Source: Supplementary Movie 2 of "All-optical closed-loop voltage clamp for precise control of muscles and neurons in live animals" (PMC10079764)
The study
The authors read membrane voltage with a fluorescent indicator and feed light back to optogenetic channels in closed loop, in C. elegans muscles and neurons and in rat hippocampal slices.

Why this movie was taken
It shows the "on-the-run" software, in which the experimenter picks the holding fluorescence (ΔF/F0) during recording. The cell is probably C. elegans body wall muscle, but the caption does not say. It should express QuasAr2 (voltage indicator, brighter on depolarization, excited at 637 nm; cyan is false colour) and BiPOLES (GtACR2, hyperpolarizing, blue light, about 470 nm; Chrimson, depolarizing, orange light, about 590 nm). Right: QuasAr fluorescence in a small, coarsely pixelated region. Upper left: monochromator wavelength (400–600 nm), coloured by wavelength. Lower left: ΔF/F0 (%), dark trace; the stepped cyan line is presumably the chosen holding value. Arrow keys show the experimenter's live settings. The time axis runs from about 20 to 31 s; sampling is up to 100 Hz. No scale bar.

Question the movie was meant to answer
How do the fluorescence and the feedback wavelength behave when the holding value is changed by hand during a recording?

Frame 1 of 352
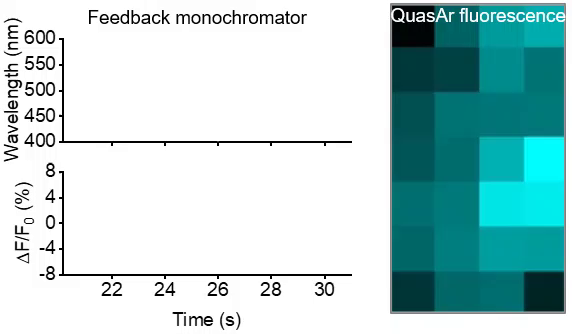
The cell, probably a *C. elegans* body wall muscle, carries its own voltmeter and two opposing current sources in its membrane. QuasAr2, an archaerhodopsin-derived indicator, brightens as depolarization favours the fluorescent, protonated state of its retinal chromophore. In BiPOLES, blue light opens GtACR2, whose chloride conductance pulls voltage toward the chloride reversal potential, while orange light opens Chrimson, which admits cations and depolarizes. Intermediate wavelengths should balance the two, so wavelength acts as a graded command. The software compares ΔF/F0 with the holding value and shifts wavelength to cancel the error. In other work, these muscles fire calcium-based action potentials and receive cholinergic and GABAergic input, so the clamp must oppose a membrane with its own currents. The experiment will test how quickly and how far voltage follows targets changed by hand.

For now, the cell's voltage state is unknown: both traces are empty, so neither ΔF/F0 nor the feedback wavelength can be read. QuasAr2 signal is present but uneven, strongest in a few adjacent pixels. That patch probably reflects more indicator or membrane there, perhaps including intracellular protein, rather than local depolarization; a single frame cannot separate expression from voltage, and the coarse pixels hide cell outlines.

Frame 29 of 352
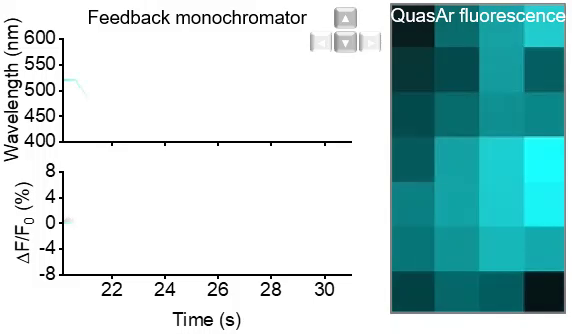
The feedback is starting to shift the cell's conductance balance toward hyperpolarization. Wavelength stays near 520 nm until about 20.6 s, where GtACR2 and Chrimson can both be partly active, then falls steadily to about 490 nm by 21.1 s. This should favour GtACR2's anion current while reducing Chrimson's depolarizing drive. The half-second slide suggests the controller adjusts wavelength in small increments, so its pace probably reflects the algorithm more than channel kinetics.

The cell's response is not yet readable: the ΔF/F0 trace shows only values near zero, perhaps slightly above, up to about the start of the shift. The trigger could be fluorescence slightly above target or a newly lowered target; neither a key press nor a step in the holding line is clear. QuasAr2 signal rises in some pixels and falls in others. A largely isopotential cell should scale more uniformly, so this probably reflects noise or slight movement, not patches of differing voltage.

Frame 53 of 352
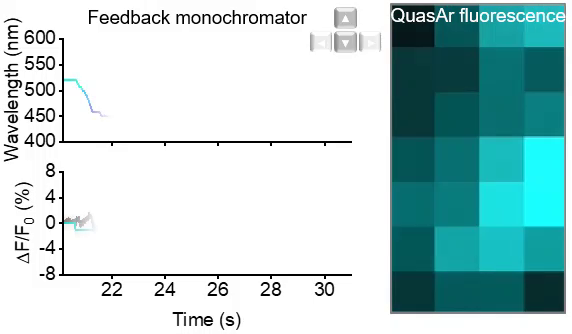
The cell appears to be giving way to the hyperpolarizing command, but late. The holding line now shows a step from 0 to about −1% near 20.6 s, so a lowered target, unclear in the last note, set off the blue shift. As wavelength falls, ΔF/F0 does not follow at first: it climbs to about 1.5% near 21.1 s, then drops steeply toward the target. The slide stops at about 460 nm as that drop appears, as expected if the error has nearly closed, then edges to about 450 nm.

GtACR2 chloride conductance probably had to outgrow residual Chrimson current and the muscle's own depolarizing currents. In other work, BiPOLES in *C. elegans* motor neurons switched from excitation to inhibition between 520 and 480 nm [PMC8313717], so much of this slide may have been spent crossing that balance point. The rise could be spontaneous depolarization, noise, or direct enhancement of QuasAr2 fluorescence by blue light. Near 450–460 nm GtACR2 should be close to maximal, so further shifts would gain little. Whether voltage holds is not yet readable. Single pixels are too noisy to show a 1% change, but most QuasAr2 pixels brighten and then dim with the trace.

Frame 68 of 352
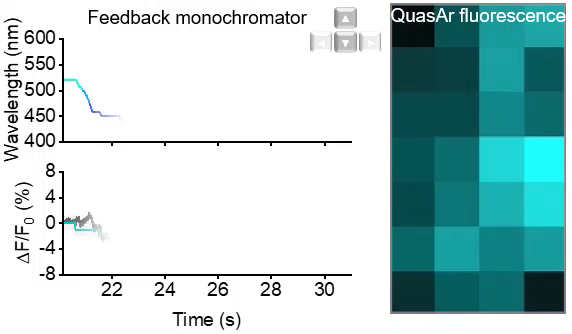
The cell is now following the hyperpolarizing command in two stages. ΔF/F0 falls from its 1.5% peak to about −1% by roughly 21.4 s, pauses there while wavelength stays near 460 nm, then drops to about −2 to −2.5% around 21.6–21.7 s. The second drop coincides with the shift to 450 nm and probably with a second lowering of the target, since the holding line seems to step down there, though it is still faint. That makes the small blue shift a response to a new command rather than a final correction.

The fast drop for only 10 nm weakens my earlier view that further shifts would gain little. GtACR2 is already near its peak, so the extra hyperpolarization probably comes from losing residual Chrimson current, or from the muscle's own calcium channels closing as voltage falls. Wavelength then holds at 450 nm until about 22.3 s, suggesting the error stayed small. The down key changes appearance shortly before wavelength dips again, so another lowered target is likely. Nearly all QuasAr2 pixels are now dimmer than at the 21.1 s peak, as expected for a fall shared by the whole cell.

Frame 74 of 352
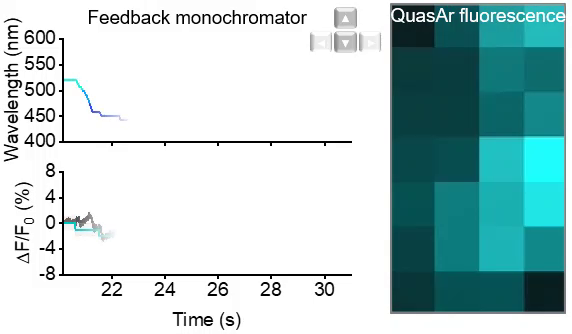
The cell appears to settle at its second, more hyperpolarized level. After the overshoot to about −2.5%, ΔF/F0 eases back to roughly −2% and stays there until about 22.1 s, while wavelength remains at 450 nm. The controller added no correction, so GtACR2's anion current probably balances residual Chrimson current and the muscle's own inward currents, with the remaining error inside the software's tolerance. The slight rebound could be mild GtACR2 desensitization or native conductances settling, but it is close to trace noise.

At about 22.3 s wavelength steps to roughly 443 nm and holds there. A further lowered target is likely, but neither its holding step nor the cell's response is readable yet. This light lies below GtACR2's peak near 470 nm, so it may not add anion current; any extra hyperpolarization would more plausibly come from losing Chrimson drive. Pixel-by-pixel QuasAr2 changes remain flicker.

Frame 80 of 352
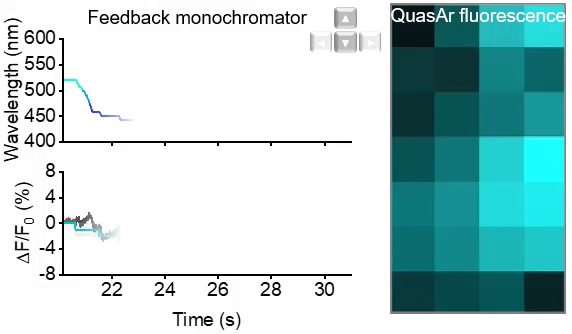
The cell is probably drifting back toward depolarization at its second holding level, and whether the bluer light has countered this is only beginning to show. ΔF/F0 now extends to about 22.3 s: it creeps from its −2.5% low to about −1%, briefly higher, and its newest, faintest end seems to turn sharply down. Partial GtACR2 desensitization or returning native inward current could cause such a creep, though it is close to noise. It adds a second explanation for the step to 443 nm: the controller may be correcting drift, not only answering a lowered target.

Wavelength then stays near 443 nm to about 22.8 s, so no further correction was made, either because the error closed or because the controller is near its useful blue limit.

Most QuasAr2 pixels brighten together, in step with the creep. A small depolarization fits, although slight movement could do the same; the display contrast makes a change of about 1% look much larger.

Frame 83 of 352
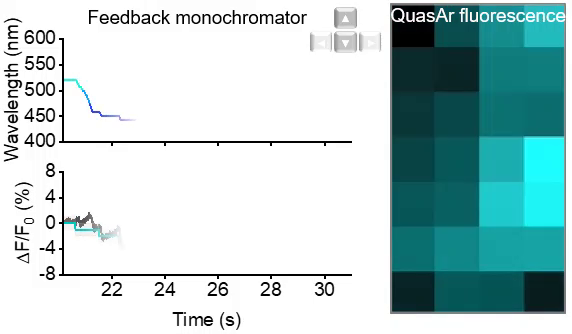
The cell now appears to hyperpolarize sharply just after the step to 443 nm. ΔF/F0 reaches the top of its upward creep, roughly −1% with excursions to about −0.5%, near 22.2 s, then falls to about −4% within roughly 0.1 s, though this newest stretch is still faint.

A 7 nm shift should change GtACR2 and Chrimson currents only modestly, so such a fast drop probably had help: calcium channels closing or potassium channels opening at the end of a small spontaneous depolarization would fit. Movement or noise remains possible. The new holding level is not readable, so −4% could be a target or an overshoot. Wavelength stays near 443 nm to about 22.9 s, showing no correction back toward orange. Most QuasAr2 pixels begin to dim together, the direction expected for hyperpolarization; the display contrast enlarges the change, so it does not argue against voltage.

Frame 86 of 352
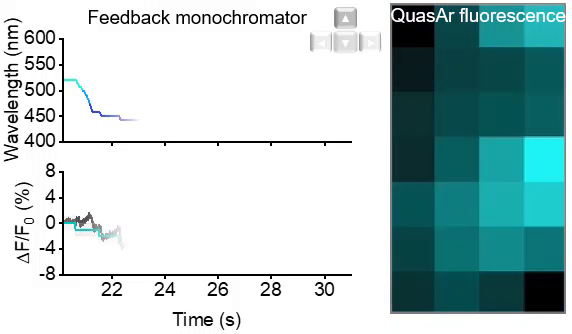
The cell appears to remain at its most hyperpolarized level so far, with no sign yet of a sustained rebound. The newest part of the ΔF/F0 trace still reaches about −4% near 22.4 s and extends only slightly further, perhaps turning up, though that end is too faint to separate recovery from noise. Wavelength stays near 443 nm to about 23.0 s, so the controller has not restored Chrimson drive. If −4% is an overshoot below the target, either the cell relaxes unaided as its own conductances settle, or the error stays within tolerance; the holding line is still too faint here to decide.

The down key fades for the fourth time. It also faded around each earlier blue shift, so fading probably marks a press and another lowered target is likely; its holding step is not yet readable. If the cell follows, it will have to hyperpolarize further with GtACR2 already near its peak. Nearly all QuasAr2 pixels now dim together, matching the sharp fall in the trace, so they report a change shared by the whole region.

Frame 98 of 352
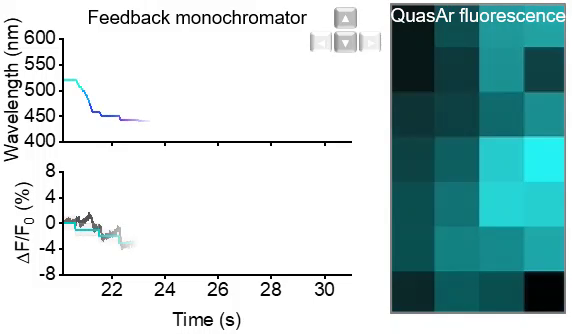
The cell settles at a third, more hyperpolarized level, so the sharp fall was mostly a commanded response. The holding line now shows a step from −2% to about −3% near 22.3 s; ΔF/F0 undershoots to about −4%, then eases back to roughly −3% by 22.8 s. Wavelength stays near 443 nm meanwhile, so the recovery needed no added Chrimson drive. Mild GtACR2 desensitization or relaxing native conductances could explain it, though noise remains possible.

From about 23.0 s wavelength edges down to roughly 441 nm. The down key has returned to full strength, which fits a brief press that lowered the target again; the new holding step is not yet readable. Such a small blue shift should add little GtACR2 current, and as voltage nears the chloride reversal potential the driving force shrinks too, so a deeper target may be hard to reach.

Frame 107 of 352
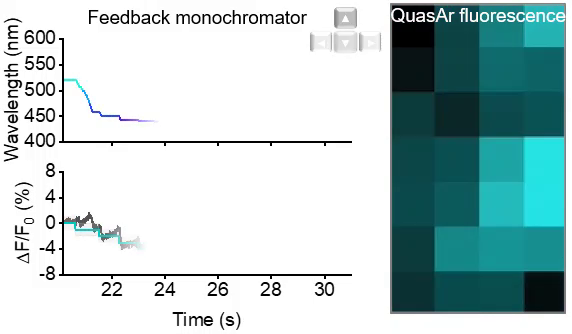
The cell is probably beginning to follow a fourth hyperpolarizing command, though this part of the record is still faint. ΔF/F0 hovers around −3%, with a brief excursion to about −2.5% near 23.0 s, then dips to between −3.5 and −4% by about 23.1 s, as the holding line seems to step down to −4%. This supports the earlier reading that the down key's fading marked a lowered target.

Wavelength only edges from about 443 to 440 nm and is nearly flat to 23.7 s. So small a blue shift is unlikely to explain the dip by itself: GtACR2 should gain little below its peak. The membrane's own conductances, such as calcium channels closing after the small rise, probably help, but a change of less than 1% is close to trace noise.

The down key fades again, so a further lowered target near 23.7 s is likely; its effect on voltage is not yet readable. More QuasAr2 pixels dim than brighten, the expected direction, but the change is no larger than noise.

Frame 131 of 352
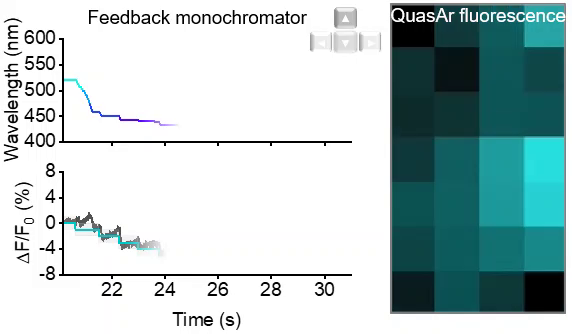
The cell settles about half a percent above its fourth target, close enough that the controller leaves it there. The holding line is now clear at −4% from about 23.0 to 23.8 s. ΔF/F0 dips to about −3.7% near 23.1 s, then mostly stays near −3 to −3.5%.

A pale band of about ±1% around the holding line probably marks the software's tolerance, and the trace stays inside it, which would explain why wavelength barely moves. The offset is therefore not evidence that blue light has run out of leverage. At this level GtACR2's chloride conductance presumably balances residual Chrimson current and the muscle's own inward currents, though chloride driving force should shrink as voltage nears its reversal potential.

At about 23.8 s wavelength drops from roughly 438 to 433 nm, then holds to 24.5 s, while the faint ends of both lower traces seem to head toward −5%. A fifth lowered target, which would leave the cell outside the band, is likely, but whether the cell reaches it is not yet readable.

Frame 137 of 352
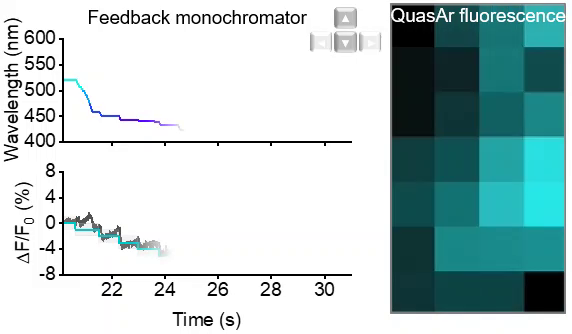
The cell is probably following its fifth hyperpolarizing command, at least in part. The holding line now steps to about −5% near 23.8 s, confirming the lowered target suspected last time, and the faint ΔF/F0 trace falls to roughly −4.5 to −5% by about 24.1 s. If this holds, the membrane had not reached its hyperpolarizing limit at the fourth level. The fall comes with the shift from 438 to 433 nm, which should not strengthen GtACR2, so loss of residual Chrimson current or closing native calcium channels are likelier aids.

Near 24.5 s wavelength drops again, from 433 to about 423 nm, as the down key returns to full strength, suggesting a sixth lowered target. GtACR2 absorbs less efficiently this far below its peak, so the change could even reduce anion current; the cell's response is not yet readable. Some QuasAr2 pixels brighten, opposite to hyperpolarization, but the change across the region is no larger than noise.

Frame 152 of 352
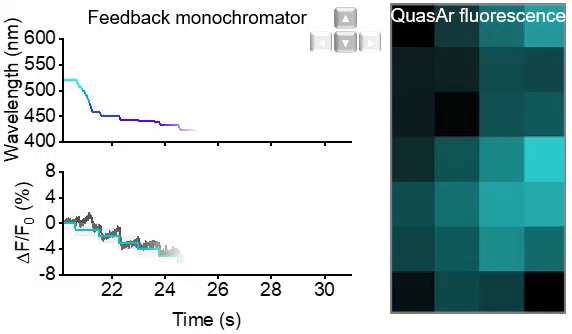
The cell appears to hold near its fifth level for about half a second, so the last fall was a sustained response rather than a brief dip. ΔF/F0 fluctuates around −4 to −5% until about 24.5 s, close to the −5% target but often slightly above it. GtACR2's chloride conductance can therefore probably still offset the remaining inward currents, with the small offset left inside the tolerance band.

The holding line now appears to step to about −6% near 24.5 s, which supports a sixth lowered target as the cause of the shift to 423 nm. The cell's response is still too faint to read. Wavelength then stays flat to about 25.1 s, so the error probably became small enough; further blue shift would probably cost GtACR2 activation. Slow QuasAr2 bleaching, if uncorrected, could also contribute to the overall decline, but would not readily explain its stepwise falls. Most QuasAr2 pixels dim together at the end, the direction expected for a further fall; the display contrast enlarges the change.

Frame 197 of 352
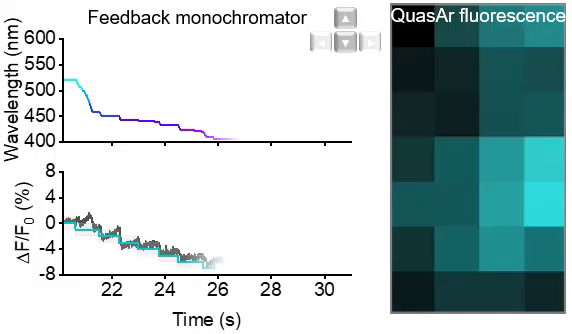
The cell reaches its most hyperpolarized level, and the experimenter then appears to turn the command around. ΔF/F0 averages about −5.5% against a −6% target from 24.5 to 25.4 s. When the target steps to −7%, it dips to roughly −6 to −6.5% by 25.7 s, then its still-faint end drifts back toward −5.5%. The cell lies above target but mostly inside the ±1% band, so the controller stops pushing once it gets there; the offset does not show that the light has lost its grip.

Over the same period wavelength falls from about 423 to 410 nm, then to 406 nm by 25.8 s, and flattens. In hippocampal neurons, BiPOLES held voltage near chloride reversal with any single wavelength from 385 to 490 nm [PMC8313717], so these violet steps should add little hyperpolarization. Loss of residual Chrimson current, closing native channels or a direct light effect on QuasAr2 could contribute. In purified QuasAr2, a minute of 400 nm light rebuilds the red-absorbing form that red light had depleted [PMC9489792], which would oppose this fall.

The up key fades for the first time near the end, so a raised target is likely; its holding step is still too faint to read. QuasAr2 is now near its dimmest across most of the region, in line with the trace.

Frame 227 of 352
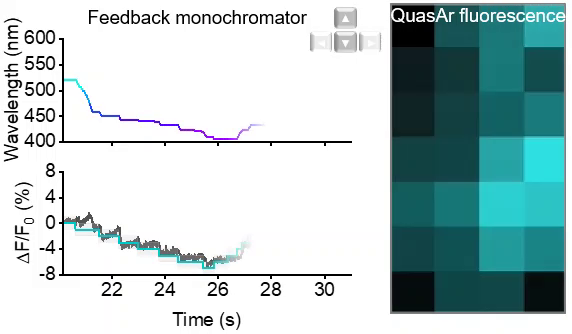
The cell is probably depolarizing again as the experimenter raises the holding value, and it follows quickly. The holding line climbs from −7% to −6% near 25.8 s and −5% near 26.4 s, then faintly through −4% toward −3% by about 26.9 s, while the up key fades twice. At first ΔF/F0 stays near −5.5% and wavelength at 406 nm: the tolerance band is rising past a cell that already lies within it, so no correction is needed. Once the −4% target leaves the cell outside the band, at 26.7 s, wavelength climbs to about 423 nm in 0.2 s and then to 433 nm, and ΔF/F0 rises to about −3% within roughly 0.3 s. Nearly all QuasAr2 pixels brighten together, as a change in one cell's voltage should make them do.

These wavelengths approach GtACR2's peak, so its anion current should grow, not shrink. Slightly more Chrimson current seems a weak explanation; native calcium channels reopening, GtACR2 desensitization or a direct light effect on QuasAr2 could contribute. At 433 nm ΔF/F0 was nearer −4.5% on the way down, so wavelength alone does not set voltage.

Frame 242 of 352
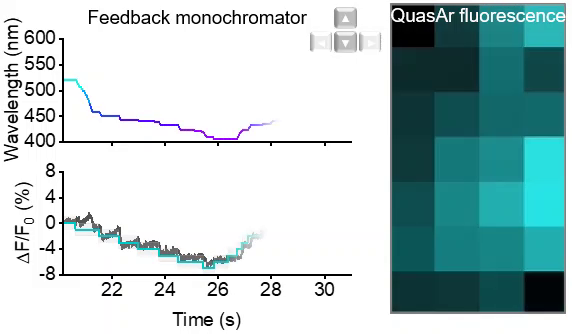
The cell is depolarizing toward the raised holding values, and the reversal is now clear enough to trust. ΔF/F0 rises from about −5.5% near 26.7 s to around −2% by 27.5 s, trailing slightly below the holding line as it steps through −4% and −3%, then reaching the −2% level. On the way down the cell lay slightly above target, so it lags in both directions, as expected if the controller stops correcting once ΔF/F0 enters the near edge of its tolerance band.

This recovery also argues against bleaching as a main cause of the decline, since bleached QuasAr2 would not regain its signal. The cell reaches −2% near 433–435 nm, whereas it needed 450 nm during descent. GtACR2 desensitization or a slow change in native conductances could produce that hysteresis, as could a direct light effect on QuasAr2.

The up key fades again briefly and wavelength edges toward 440 nm near 28.2 s, so another raised target is likely; its effect is not yet readable.

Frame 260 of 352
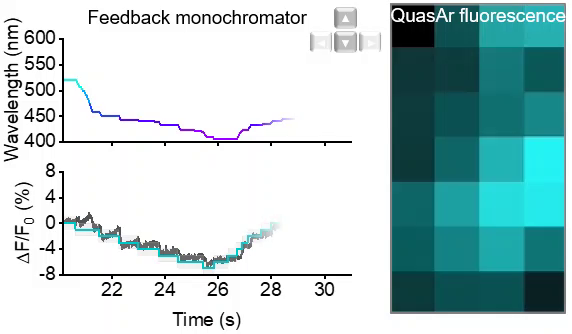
The cell is depolarizing back toward its starting fluorescence, following two more raised commands with a small lag. The holding line now steps to −1% near 27.6 s and, still faintly, to 0% near 28.0 s. ΔF/F0 climbs from about −2% to roughly −1%, and its faint end nears 0% by 28.3 s.

The light has only reached about 440–445 nm, close to GtACR2's peak and far from the original 520 nm. During descent, similar light held the cell near −3%, so the hysteresis has persisted. Besides GtACR2 desensitization, sustained chloride entry could have raised intracellular chloride and made its reversal potential less negative, weakening the blue-light clamp. That is a guess; overcorrected bleaching or a direct light effect on QuasAr2 could also mean that equal ΔF/F0 no longer represents equal voltage.

The up key fades briefly again as wavelength reaches 445 nm, so a target above baseline may follow. Nearly all QuasAr2 pixels brighten by the end, consistent with a slow rise shared by the whole cell.

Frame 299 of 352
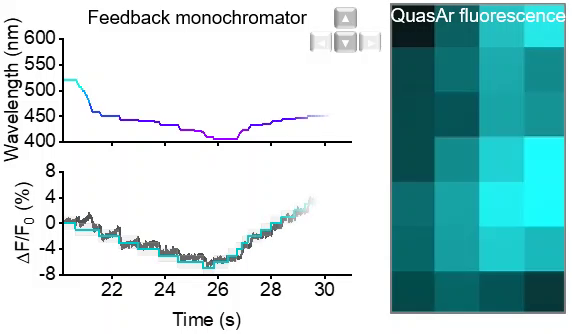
The cell has probably crossed its starting voltage and is depolarizing beyond it, as the experimenter raises the target above baseline. The holding line now clearly reaches 0% near 28.0 s and 1% near 28.4 s, then more faintly 2% and 3%. ΔF/F0 follows closely, to roughly 3% by 29.6 s, although that end is still faint. The target above baseline suspected last time is therefore confirmed.

Wavelength creeps only from about 445 to 450 nm, where GtACR2 should still dominate Chrimson. At 450 nm during descent, ΔF/F0 sat near −2%, so the hysteresis has widened to several percent. A small gain in Chrimson current could tip a membrane with weakened chloride clamping, and native calcium channels might amplify it. But overcorrected bleaching, or blue-light enhancement of QuasAr2 fluorescence, could raise ΔF/F0 without equal depolarization.

QuasAr2 pixels brighten more broadly, the expected direction, but dim edge pixels brighten too, so display scaling or background probably contributes.

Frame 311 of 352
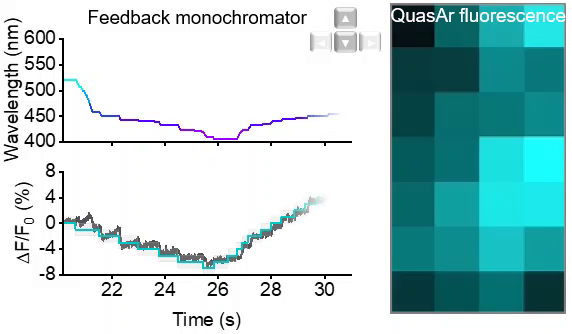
The cell appears to hold its newly raised level above baseline instead of running away into a spike. ΔF/F0 briefly overshoots the 3% target, reaching about 3.5–4% near 29.5 s, then stays around 3.5% to 30.0 s. The holding line meanwhile seems to step to 4% near 29.7 s, though this end is still faint, so the cell passes from slightly above one target to slightly below the next. Wavelength stays near 450 nm throughout, so the error was probably within tolerance.

In other work, depolarized body wall muscle fires all-or-none action potentials carried by EGL-19 calcium channels and ended by SHK-1 and SLO-2 potassium channels [PMC11781704]. No such event appears here. GtACR2's remaining anion conductance could help prevent one, but the trace cannot show this.

The up key fades and returns as wavelength edges to about 454 nm just after 30 s, so a further raised target, probably 5%, is likely. Its effect is not yet readable. Most QuasAr2 pixels remain brighter than before this rise, despite a brief peak in the last note, so the broad brightening persists with the trace.

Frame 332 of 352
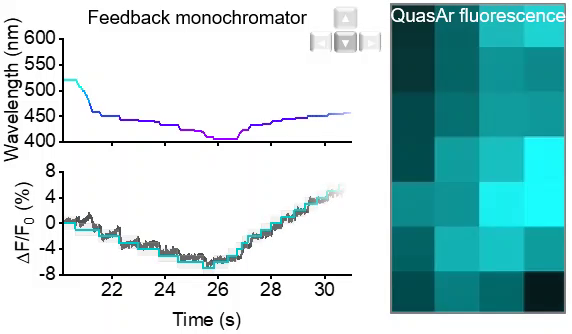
The cell keeps depolarizing in small steps, each following a raised target rather than breaking into a spike. The holding line is now clearer: it reaches 4% near 29.7 s and 5% near 30.1 s, perhaps 6% at its faint end. ΔF/F0 climbs from about 3.5% to roughly 5% by 30.6 s, mostly at or slightly below target.

Wavelength rises only from about 450 to 457 nm, yet similar light held ΔF/F0 near −1% during descent, so the hysteresis is now about 6%. Light this close to GtACR2's peak should not depolarize the cell if chloride reversal still lies below rest. Where chloride reversal is less negative than rest, as in engineered heart muscle, blue light on BiPOLES does depolarize [PMC10730631], so chloride loading is a possible explanation. GtACR2 desensitization with a little more Chrimson current could also explain the rise, but so could a drifting fluorescence baseline or a direct light effect on QuasAr2. The up key fades at least twice, so further raised targets are likely.

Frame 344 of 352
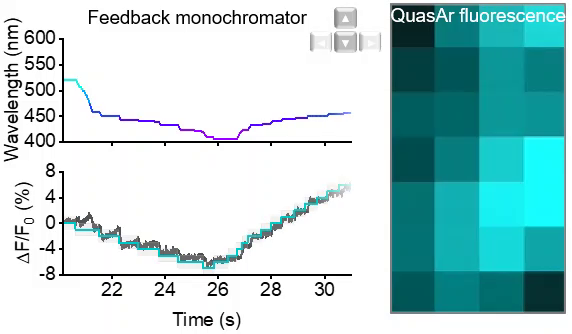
The cell ends the plotted record at its highest level, still graded and close to command, with no spike-like transient. The 6% target is now clearer from about 30.5 s, and ΔF/F0 rises from roughly 4.5–5% to about 5.5% by 31 s, although this end is faint. It stays slightly below target, as in most of the climb, so the controller probably tolerates a small error rather than having reached a depolarizing limit.

Wavelength remains near 457 nm, far from the 520 nm that held the cell near 0% at the start. The hysteresis therefore remains unexplained: chloride loading or GtACR2 desensitization could let small Chrimson and native inward currents prevail, but fluorescence drift could mimic part of it. The 6% signal alone cannot establish how many millivolts the cell moved.

The up key has now faded about thirteen times, one for each 1% step from −7 to 6%, so its fading marks the experimenter's commands. Single QuasAr2 pixels remain noisy, but the region as a whole ends at about its brightest, in line with the trace.

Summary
The cell's membrane forms part of a feedback loop. QuasAr2 reports voltage, the software compares ΔF/F0 with a target, and wavelength sets the balance between GtACR2 anion current and Chrimson cation current. At 520 nm the cell sat near 0%. From 20.6 to 25.4 s the target fell in seven 1% steps to −7%. Wavelength slid to 460 nm by about 21.3 s, then stepped to 406 nm by 25.8 s. ΔF/F0 lagged the first command, rising to 1.5% before dropping, then descended to about −6.5% at 25.6 s, mostly slightly above target. From 25.8 s the target rose in thirteen 1% steps to 6% at 30.5 s. Wavelength returned to only about 457 nm, while ΔF/F0 climbed to about 5.5% by 31 s. QuasAr2 across the whole imaged region dimmed and brightened with the trace. The cell therefore probably hyperpolarized and then depolarized in a graded way, with no clear spike. A pale band of about ±1% around the target probably marks tolerance: wavelength moved fast only when ΔF/F0 lay outside it, which explains the flat stretches and small offsets.

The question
Largely answered for fluorescence. It follows hand-set targets in both directions, usually within 1% and a few tenths of a second. Lower targets bring bluer light and higher targets longer wavelengths (frames 131, 242 and 344). The first step is slowest: about 60 nm of shift over 0.6 s, before ΔF/F0 reaches the band (frame 68). Later steps need roughly 0–20 nm. ΔF/F0 settles above falling targets and mostly below rising ones, as expected if correction stops at the near edge of the band; the offsets near −4 to −7% therefore do not show a limit of the clamp. ΔF/F0 clearly leaves the band around 26.7 s, when targets rose fastest (frame 242). The movie does not show how many millivolts each step represents, and without open-loop controls it cannot separate feedback from drift or direct light effects.

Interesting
1. Wavelength does not uniquely set fluorescence: 450 nm accompanied about −2% near 22 s but 3–4% near 30 s. The difference is clear, its cause uncertain. Positive values under 445–457 nm light are unexpected, since the paper's Movie 1 shows worms with BiPOLES in cholinergic neurons staying relaxed up to nearly 490 nm. Chloride loading, GtACR2 desensitization or baseline drift could explain it. Test with ascending and descending wavelength ramps under patch clamp, measuring chloride reversal.

2. ΔF/F0 kept falling as light moved from 450 toward 406 nm, where GtACR2 should absorb less. In other work BiPOLES held neurons near chloride reversal across 385–490 nm, and its effect on worm body length was not significant at 400 nm [PMC8313717]. Loss of Chrimson current might help, and a direct effect on QuasAr2 is possible, although prolonged 400 nm light restores the protein's red-absorbing form [PMC9489792], which would more naturally raise the signal. I am confident of the trend, but not that it is all voltage. Test in cells expressing QuasAr2 alone, and with simultaneous electrode recording.

3. Brief rises near 21.1 and 22.2 s precede rapid falls, and most of the imaged region brightens and dims with them. They may be small calcium-dependent depolarizations, or movement; confidence is low. Test by repeating the steps with L-type calcium channels reduced (*egl-19* mutants) and synaptic input blocked.

